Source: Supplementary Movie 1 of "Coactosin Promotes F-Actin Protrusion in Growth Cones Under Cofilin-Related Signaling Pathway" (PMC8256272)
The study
The authors ask what coactosin, an actin-binding protein of the ADF-H domain family (which also includes cofilin), does in neuronal growth cones and in axon growth. They use chick embryos, cultured chick oculomotor neurons and the NG108-15 neuronal cell line, changing coactosin levels and imaging actin and related proteins.

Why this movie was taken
It is part of the live imaging of introduced coactosin in NG108-15 cells, whose growth cones are large and flat, with lamellipodia and filopodia, and so suit the observation of actin arrays. The cells co-express EGFP-coactosin (green) and mCherry-actin (red); overlap appears yellow. Growth cones were induced by serum starvation. A single two-colour panel was recorded by live structured illumination microscopy (SIM, a superresolution method) with a 63× oil lens. There are 66 frames, about 10 s apart; the printed clock runs from 0.0 to 650.4 s. Scale bar 2 µm.

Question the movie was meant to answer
Where is coactosin in a living growth cone relative to actin, and how do the two distributions change over time?

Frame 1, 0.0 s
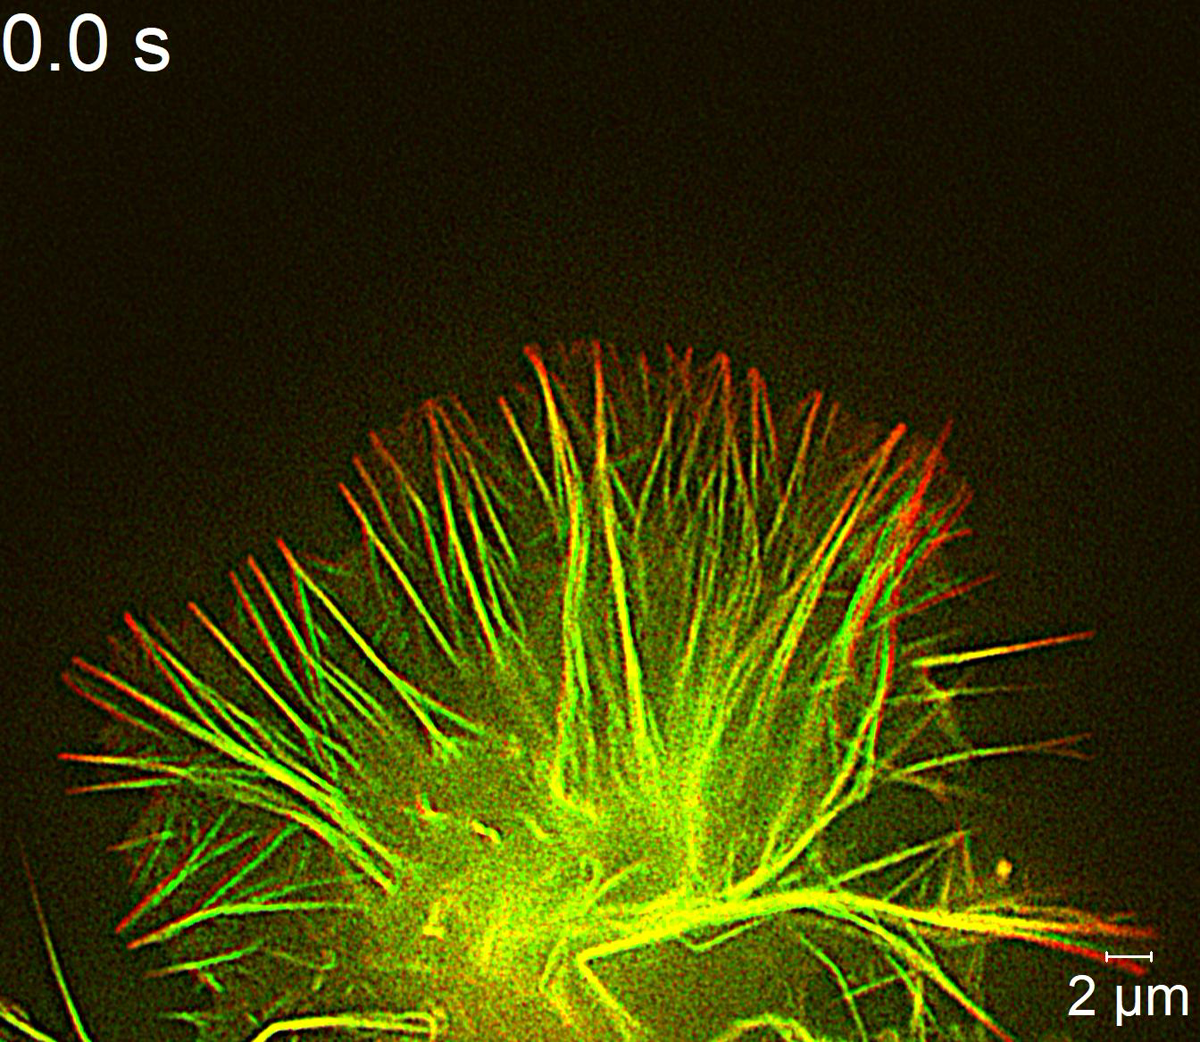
This NG108-15 growth cone is spread into a broad fan, with actin bundles radiating through a thin peripheral sheet and a thicker central domain behind them. In growth cones generally, filaments add subunits at barbed ends facing the membrane, while polymerization pressure and myosin II drive the network rearward, to be bent, severed and recycled near the transition zone. Filopodia advance when tip assembly outpaces this flow. Coactosin, like cofilin, has an ADF-H domain but is not known to sever filaments; other work suggests it binds F-actin and can counter capping. The movie asks which part of this treadmill coactosin occupies.

Already the two proteins overlap only in part. EGFP-coactosin lines most bundle shafts and their inner ends, but the distal microns of many filopodia and parts of the leading edge are dominated by mCherry-actin. Since this holds for tips pointing in different directions, a simple channel shift cannot explain it, though side-by-side fringes along shafts may reflect movement between exposures. The tips hold the newest actin, so coactosin probably joins filaments after assembly, but one frame cannot show that order. Centrally, both signals are diffuse around hooked bundles and short curved fragments, consistent with buckling and breakdown of older actin.

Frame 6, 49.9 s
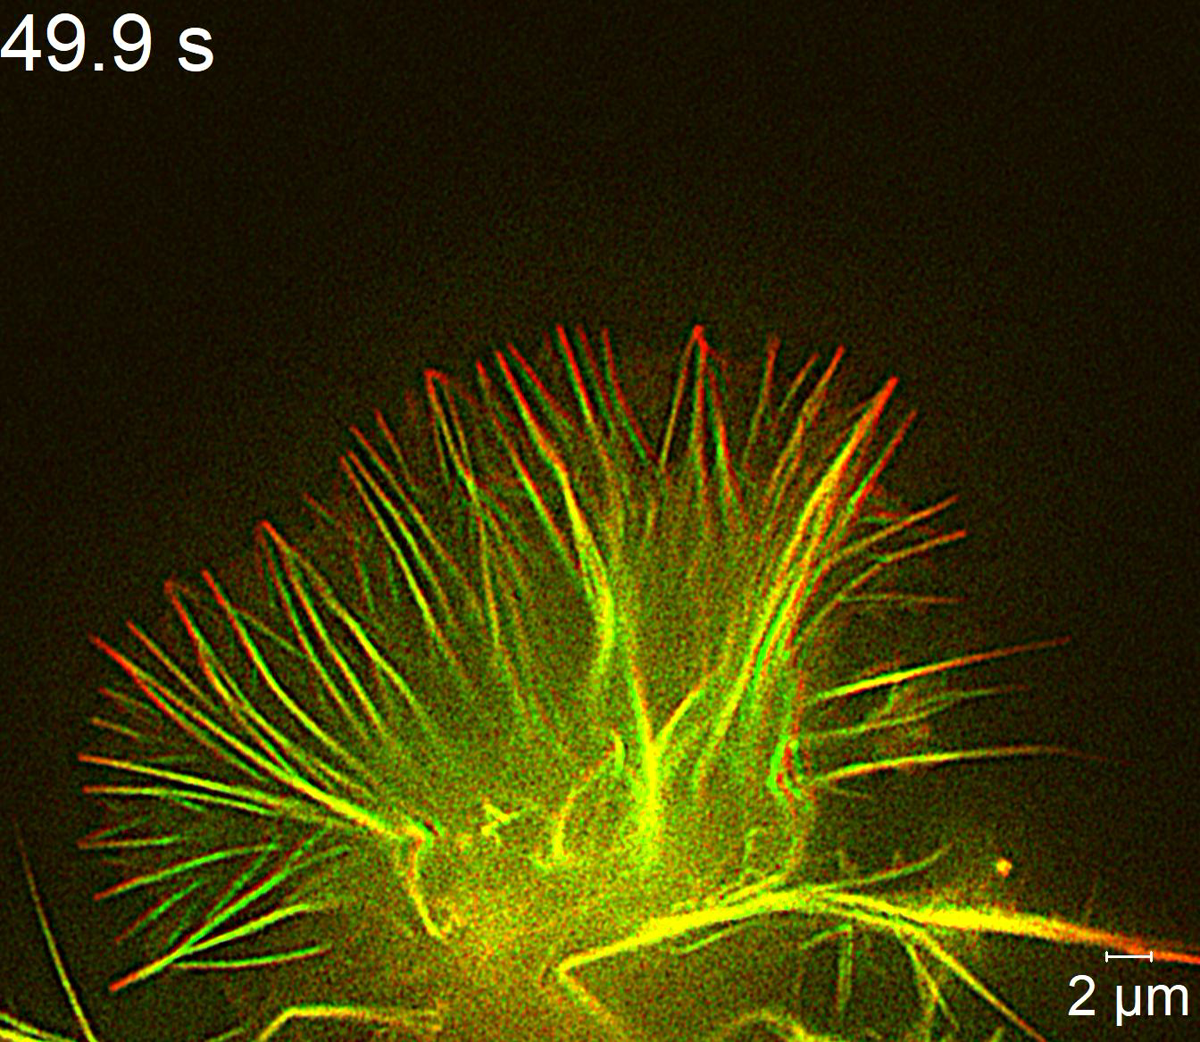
The growth cone is dismantling old bundles at their inner ends while keeping its leading edge nearly in place; tips at the front advance, and some at the flank withdraw, by only about 1 µm. One long bundle thins and parts at about 20 s. Its outer portion stays attached near the edge, while the free end of the curved inner piece draws back roughly 2.5 µm over the next 30 s. Bundles on both flanks kink or fold at the transition zone, and central ones converge into a Y. Myosin II contraction probably drives the bending, with cofilin or mechanical stress breaking the filaments.

EGFP-coactosin remains on the bent and broken pieces without clear enrichment where the bundle parts, so the frames do not suggest that it makes the cut. Filopodial tips stay actin-dominated throughout. If flow is replacing their filaments, this persistent gap strengthens the idea that coactosin joins after assembly, though exclusion by tip proteins could produce it too.

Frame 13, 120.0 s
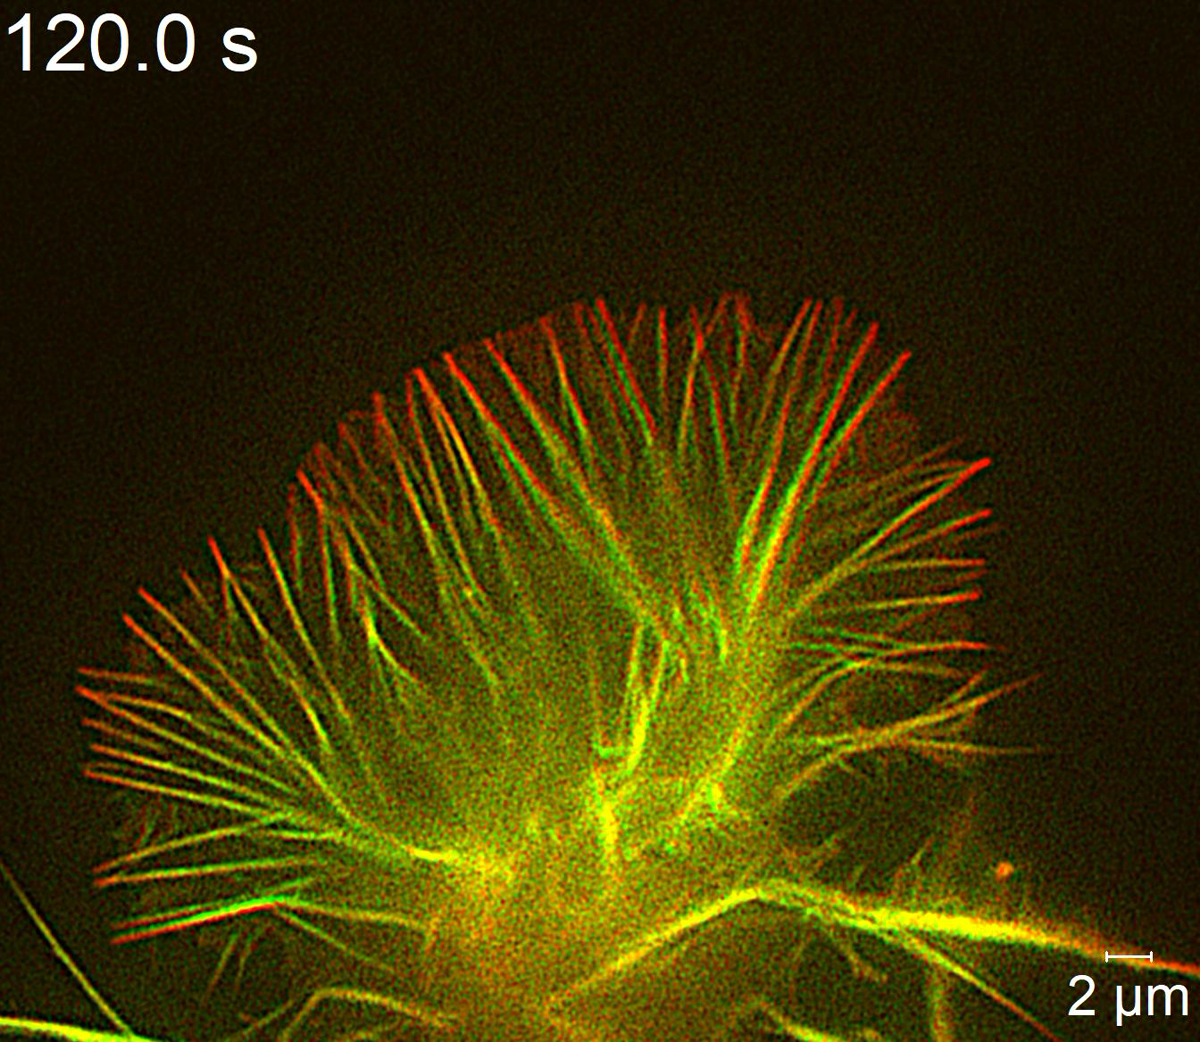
The growth cone now pushes its edge forward while its actin network keeps flowing backward, so assembly must be outpacing flow at the front. The forward edge gains about 1.4 µm, and mCherry-actin-rich veils with little EGFP-coactosin fill gaps between filopodia, probably lamellipodial sheets built by branched nucleation. Behind them, a dense knot where bundles converge slides inward, and the vertex of a V-shaped filopodial pair moves at roughly 5 µm/min, so new subunits are probably replacing the filopodial shafts.

Along filopodia, EGFP-coactosin rises gradually against mCherry-actin, covering half its climb about 1.5 µm from the tip and levelling off by about 3 µm. At the measured flow, actin would take some 20 s to reach the half-way point and 40 s to reach the plateau. This zone persists and follows the advancing edge, which supports delayed coactosin binding. The veils lack coactosin too, so exclusion by filopodial tip proteins alone is less likely.

In the central domain, the side arm of the Y and several curved fragments fade within about 50 s, while arriving bundles bend and splay. Both markers dim together there, but the image also softens between about 60 and 100 s, so this shared loss is only weak evidence that coactosin stays on old actin until disassembly.

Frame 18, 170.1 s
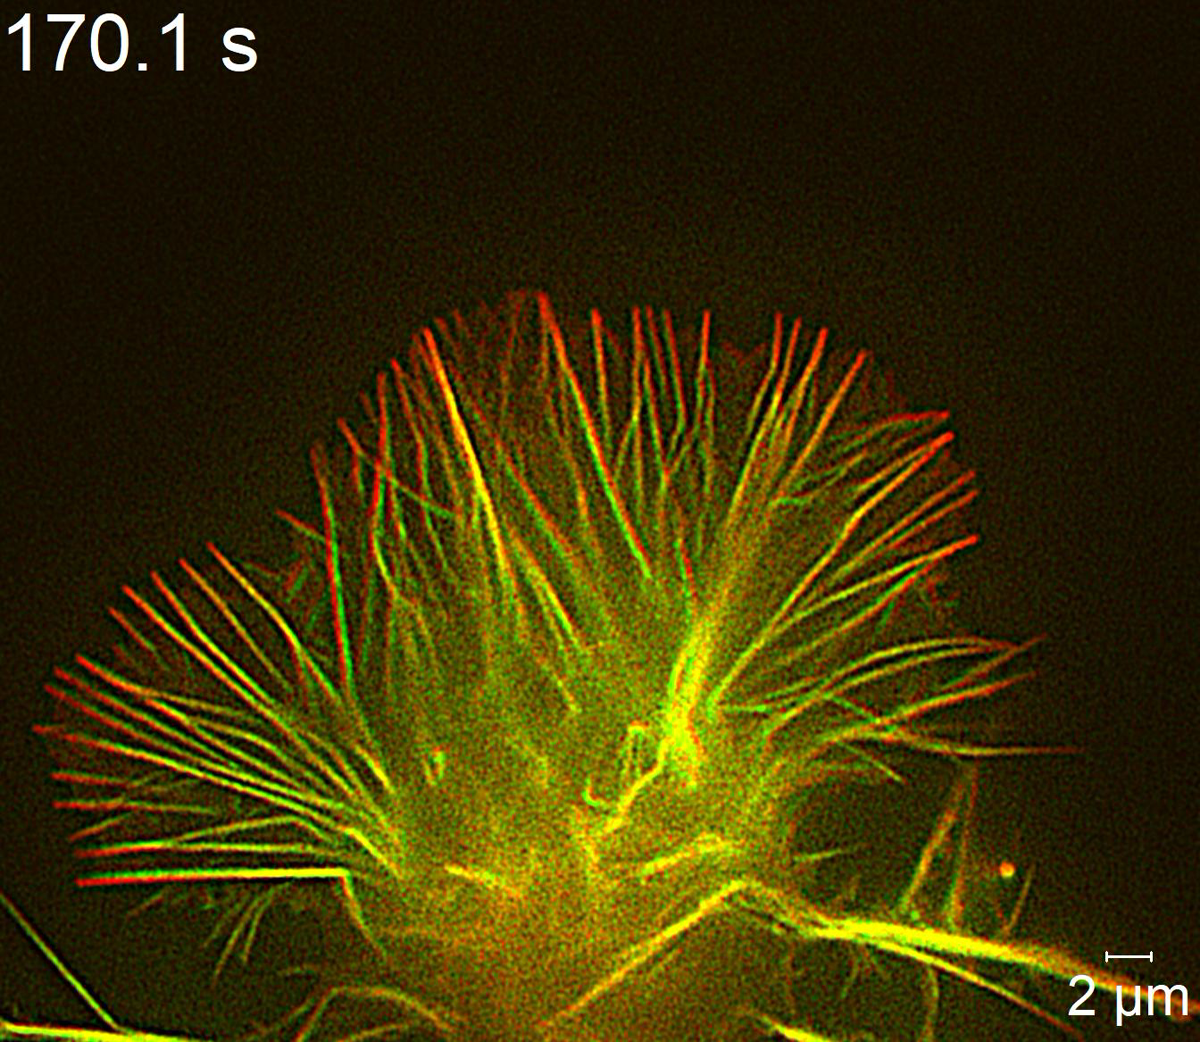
The growth cone is turning its actin treadmill unevenly. Left-flank filopodia gain nearly 2 µm, while several on the right and the right-hand front withdraw 1–2 µm, so the balance between assembly and flow is set locally. The lowest left filopodium shows both terms: its kink slides inward about 3 µm while its tip advances nearly 2 µm. If that kink marks the same filaments, the shaft outside it grew by 4–5 µm, or about 5–6 µm/min. EGFP-coactosin already lines most of this lengthened shaft and is sparse only near the tip, strengthening the case for delayed binding to newly assembled actin.

Front bundles gather into a thick cable whose knot moves inward at roughly 5 µm/min. The central bundle ahead of it folds and roughly halves its end-to-end length, its inner end moving less, as expected where flow slows and compresses the network. On the left, a central fragment separates from its incoming bundles. Coactosin marks both cable and folds, so it persists through convergence and buckling.

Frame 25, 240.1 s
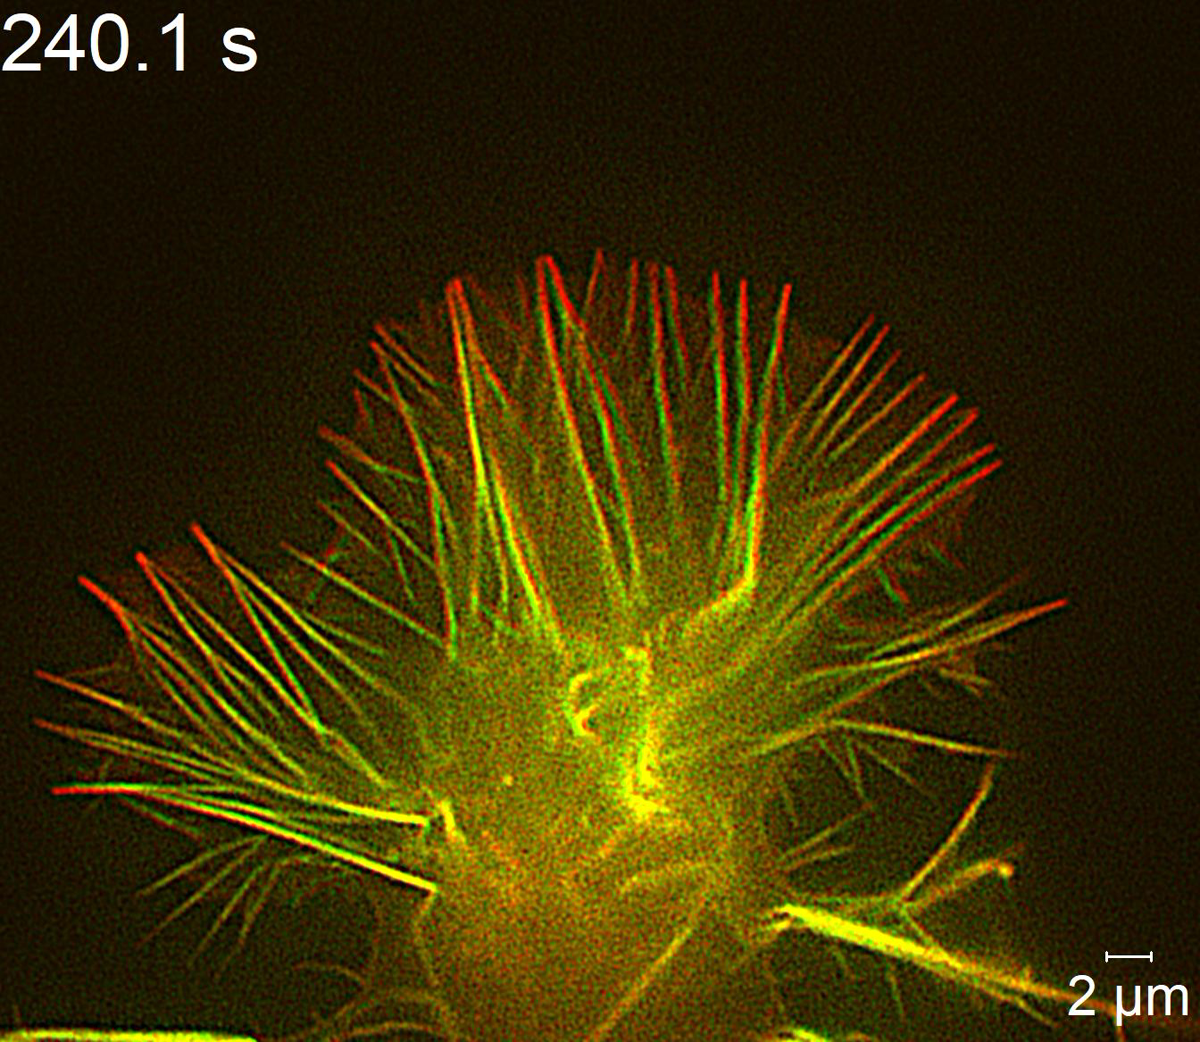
The growth cone is extending its front again while breaking the thick cable's connections behind it. The front gains about 1.5 µm, and much of the right-hand front that had withdrawn recovers, so that loss reflected a temporary shift in the balance of assembly and flow. The cable's outer shaft thins and separates, while its knot slides inward about 3–4 µm and slows after about 220 s, as expected where flow stalls.

Between 200 and 220 s, a hook appears where incoming bundles had ended, probably from their buckling and breakage. A transverse link briefly joins bundles on either side and largely fades by 240 s, leaving a sharp kink. Left filopodia gather into fewer groups, several sharing tips, perhaps zippered by crosslinkers.

EGFP-coactosin marks the hook, link and kink, all built from older shafts, yet remains sparse at the advanced tips. It thus keeps its position relative to filament age as bundles reorganise, which fits delayed binding but does not show that coactosin drives the remodelling.

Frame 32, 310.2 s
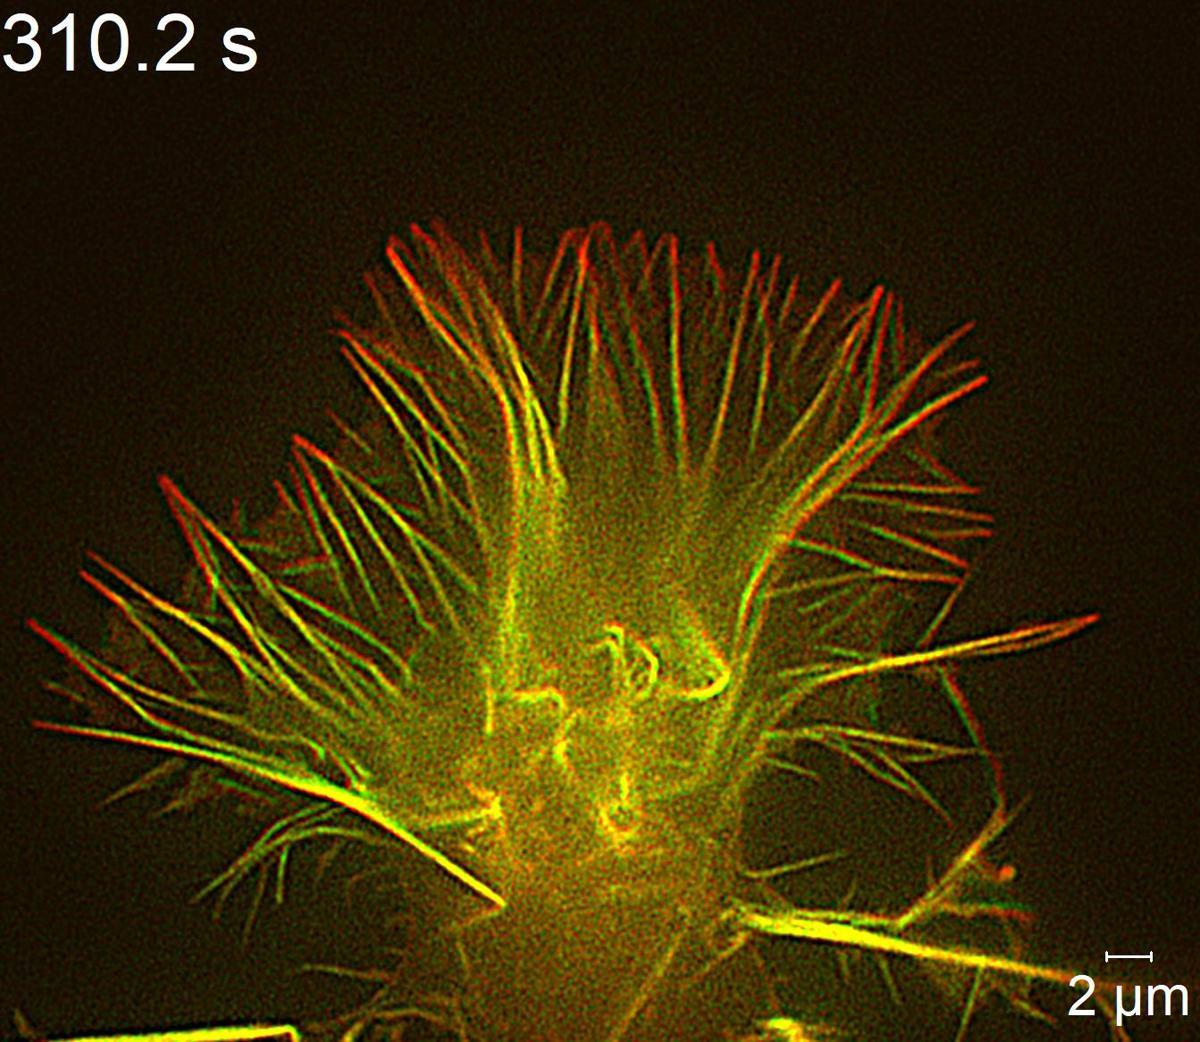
The growth cone is clearing the middle of its actin array by breaking long front bundles while their tips keep growing. The forward edge gains about 1 µm, and roughly 3 µm at its left shoulder. Between 260 and 280 s, central bundles thin midway along their shafts. Their inner pieces curl into arcs by 290 s, as expected where compression buckles actin at the transition zone. A cluster of freed outer ends still slides inward at about 5–6 µm/min while its tips stay forward, so these shafts are probably lengthening distally. Flow therefore does not need a continuous pull through each bundle's inner end; polymerization or the surrounding network may move them.

The sharp kink travels inward about 4 µm and folds into a hook as its outer shaft fades. Bundles on the right merge into one curved cable, probably through lateral crosslinking. Deeper in, the knot left by the earlier thick cable curls into a small ring and still carries both markers, so an isolated remnant can outlast its connections by more than a minute. EGFP-coactosin marks arcs, hook, cable and freed ends alike, while tips remain mCherry-actin-rich. It thus follows established filaments through breakage, with no clear buildup beforehand to suggest that it severs them.

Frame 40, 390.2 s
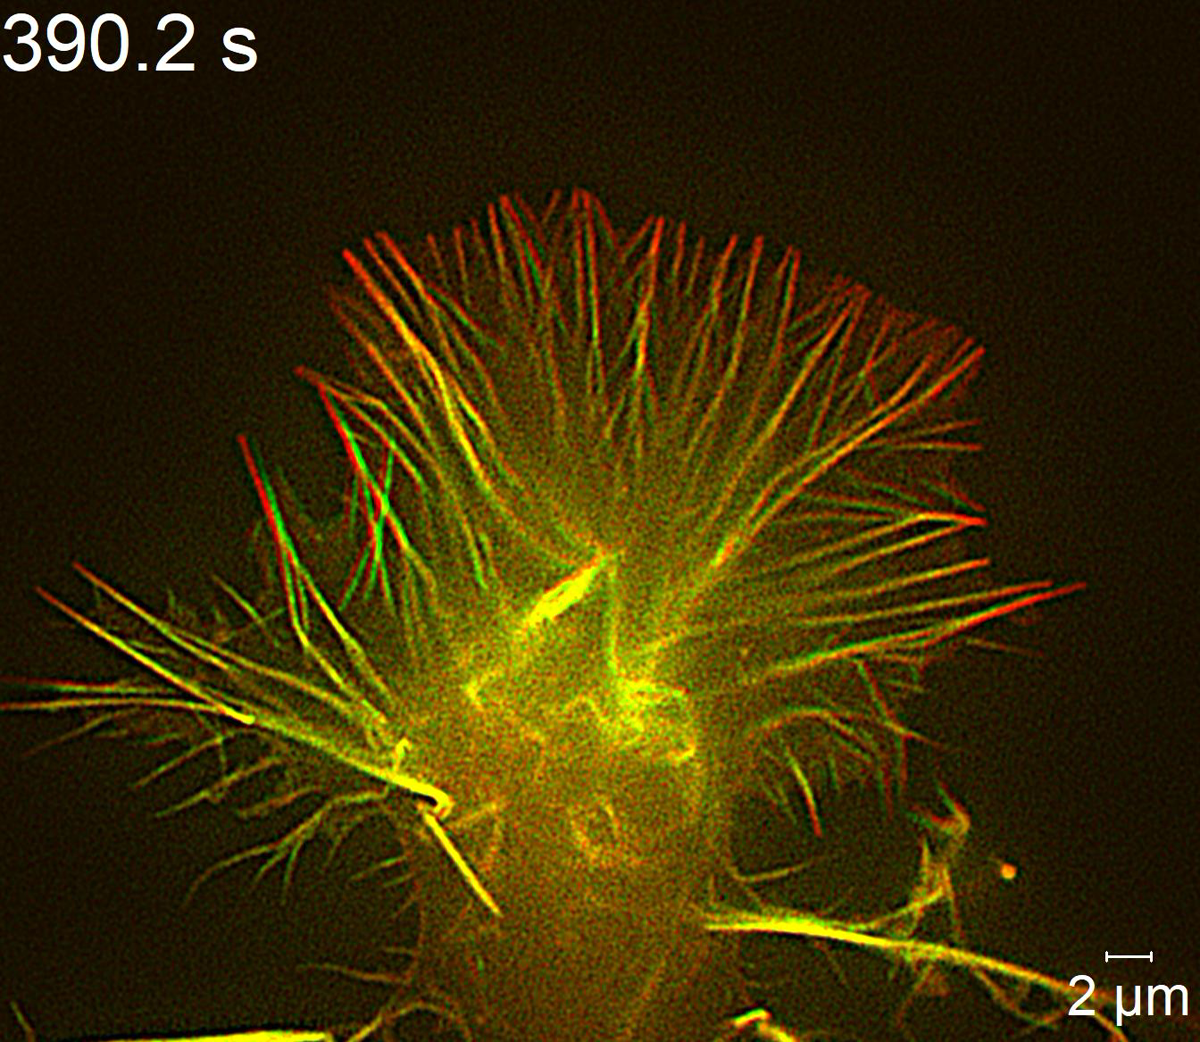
The growth cone is now folding its large bundles at the transition zone, probably because flow drives their outer shafts inward faster than their inner ends can move. The freed shafts on the left of the front gather with their neighbour by 340 s. Their bend then travels inward at about 6 µm/min while the hooked inner tail barely moves, compressing the segment between them into a dense, oblique rod. EGFP-coactosin and mCherry-actin brighten there together, suggesting packing of decorated filaments rather than selective coactosin recruitment.

The curved right-hand cable kinks by about 340–350 s, and its inner part collapses into a tangle by 380–390 s. The thick lower-left bundle parts between 320 and 340 s: its outer piece hooks and slides inward, but its inner rod stays almost still, probably anchored or outside the flow. The central ring left by the old knot, by contrast, keeps most of its mCherry-actin while its EGFP-coactosin dims, more than in the surrounding cytoplasm. Coactosin may therefore leave aged actin before the filaments go, although bleaching of EGFP that no longer exchanges could look the same.

The front gains about 1.3 µm, mostly by 350 s, and tips and right-hand veils stay coactosin-poor. A left filopodium sweeps forward about 3–4 µm; its offset signals partly reflect movement between exposures.

